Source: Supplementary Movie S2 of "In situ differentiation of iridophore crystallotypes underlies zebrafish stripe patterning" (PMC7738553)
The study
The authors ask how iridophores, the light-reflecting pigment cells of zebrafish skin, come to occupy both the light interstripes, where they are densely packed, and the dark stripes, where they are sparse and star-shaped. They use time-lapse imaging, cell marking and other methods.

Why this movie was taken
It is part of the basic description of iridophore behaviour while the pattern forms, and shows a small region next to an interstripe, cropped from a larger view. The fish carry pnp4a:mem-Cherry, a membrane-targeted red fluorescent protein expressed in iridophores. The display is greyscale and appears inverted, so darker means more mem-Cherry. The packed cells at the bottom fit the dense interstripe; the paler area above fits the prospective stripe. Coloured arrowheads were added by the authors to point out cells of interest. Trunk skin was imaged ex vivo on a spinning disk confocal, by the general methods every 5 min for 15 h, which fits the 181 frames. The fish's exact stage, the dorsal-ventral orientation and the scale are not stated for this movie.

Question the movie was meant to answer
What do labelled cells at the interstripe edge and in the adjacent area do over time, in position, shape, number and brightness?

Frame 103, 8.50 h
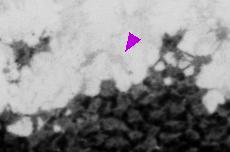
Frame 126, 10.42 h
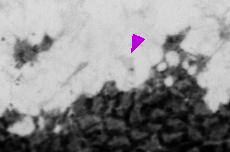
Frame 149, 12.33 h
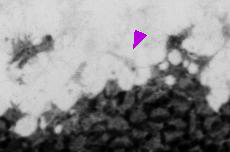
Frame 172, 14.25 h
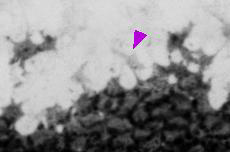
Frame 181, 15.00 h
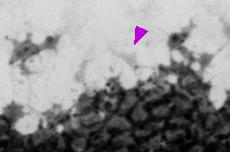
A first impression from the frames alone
The persistent spot seems to be lost as the faint cell's body broadens. The spot is visible from the first hour through about 12.4 h and gains contrast, but it is hard to find by about 13.7 h, just when a broader pale, branched body occupies the place. The signal also levels off near 13 h. One reading is that the spot was a compact part of the same cell, or a folded membrane store, that spread out. That would make part of the emergence a redistribution of existing mem-Cherry rather than new expression. Against this, the earlier rise of the surrounding band while the spot also strengthened fits new expression. The authors' arrowhead lies close by, so the spot may simply be blurred or masked.

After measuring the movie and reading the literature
Labelled spot persists beside emerging pigment cell
In this one movie, a small fluorescent dot that seemed to vanish as a new reflective pigment cell spread out is in fact still there to the last frame, so there is no sign that it unfolded to make that cell.

What causes the cell to brighten, and what the dot is, cannot be tested in this projected greyscale movie; that needs the raw z-stack and a nuclear reporter. What can be tested is whether the dot is lost, and it is not.

Near the edge of a zebrafish interstripe a faint cell appears in the future dark stripe, with a small labelled dot beside it. The first reader thought the dot vanished at about 13.7 h and might be folded membrane that spread out into the cell.

A search that ignored the track found the dot at the same place in 47 of 47 frames from 135 to 181, and it is visible at the tip of the cell to the end. Its label rose to about 1260 units by frame 118 and ended at 1285. Digitally erased, it gives a detector value of 10 or less; the real dot never fell below 25.6. The detector also registers a true loss, of one dot in Movie S5. Contrast with its surroundings did fall, because the cell beside it darkened, and detector values dip around frames 161-164. Those are what misled the reader. The arrowhead is about 20 pixels away.

The dot is also too small. The body gained 4,300 to 6,200 units, depending on background, against about 1,250 in the whole dot, which itself gained. The reader was right that the body broadens and its signal largely levels off. New expression is the likeliest cause of the gain, but a dim cell flattening or entering focus is not excluded.

The paper reports this cell as an onset of pnp4a expression, and Supplementary Fig. 1b shows the dot, unlabelled, at 510 and 855 min. Figs. 1 and 2 and Supplementary Fig. 2 do not address it.

The dot may belong to the cell or be a fragment. It seems to predate the body, though between frames 30 and 55 it is too faint to be sure it is one object. Late on, it shifts with the body more than with dense tissue, yet short-term motion is inconsistent. Only 1 of 3 purple-marked emerging cells has a persistent dot: none in S3, only transient ones in S4. Membranous vesicles near pigment cells are known from another lineage (PMC4764569), a lead only.

The finding as stated is a visibility error in sparse stills, and I score it low.

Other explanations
1. Spot unfolds into the body: against, spot content flat to the end and too small. About 2%. A brief small transfer balanced by new label would not be detected.
2. Masked by arrowhead or out of focus: against, tip about 20 px away, dense focus stable; mild local softening of a neighbour may add to the lower contrast.
3. Lost and replaced by another dot: against, 47 of 47 late frames at one site, steps at most 2.24 px. About 3% late; for frames 30-55 the identity is less sure.
4. Debris or shed vesicle unrelated to the cell: for, it is visible before the body, dots persist in S5, and 2 of 3 purple-marked cells lack a persistent spot; short-term x motion does not follow the body (r -0.23). Against, spot shift (+2.5,-1.8) px resembles body (+2.0,-1.5) and not dense tissue (+0.4,-0.3), and y motion follows the body (r 0.54). The body box sits beside the spot, so this is suggestive only. About 50%.
5. Body gain is flattening or z-movement, not expression: not testable here. About 25%.

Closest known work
Nearest: PMC7738553 (source, opened): same cell and place reported as new pnp4a expression; the spot is pictured but unmentioned. Left as new: only that the dot persists and brightens, n = 1, meaning unknown.
PMC4764569 (passages opened): xanthophore-lineage airinemes leave membranous vesicles that stay on target cells; same, lasting membrane dots near pigment cells; differs, other lineage and label, and no emerging iridophore.
PMC3667786 (passages opened): iridophores killed with a pnp4a transgene end in extrusion bodies; fragments exist, but under ablation.
PMC4807848 (passages opened): surplus cell surface stored in bleb-like protrusions; the same membrane-store idea, in rounded cells and models; our spot is not spent.
PMC4853480 (passages opened): iridophores proliferate and spread into vacant skin; no spot.

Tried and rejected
First noise null was contaminated by arrowhead pixels and replaced. Wide body box was contaminated early by the interstripe and replaced by tight and spot-following boxes with several backgrounds. Focus as cause of spot brightness: correlation with sharpness -0.40 (dense, frames 149-181) and otherwise -0.10 to -0.19; the sign is opposite to a shared focus artefact but -0.40 is unexplained. Co-motion did not settle whether spot and body are one object. A companion spot as a general feature of emerging cells was rejected: absent in S3, none persistent in S4.

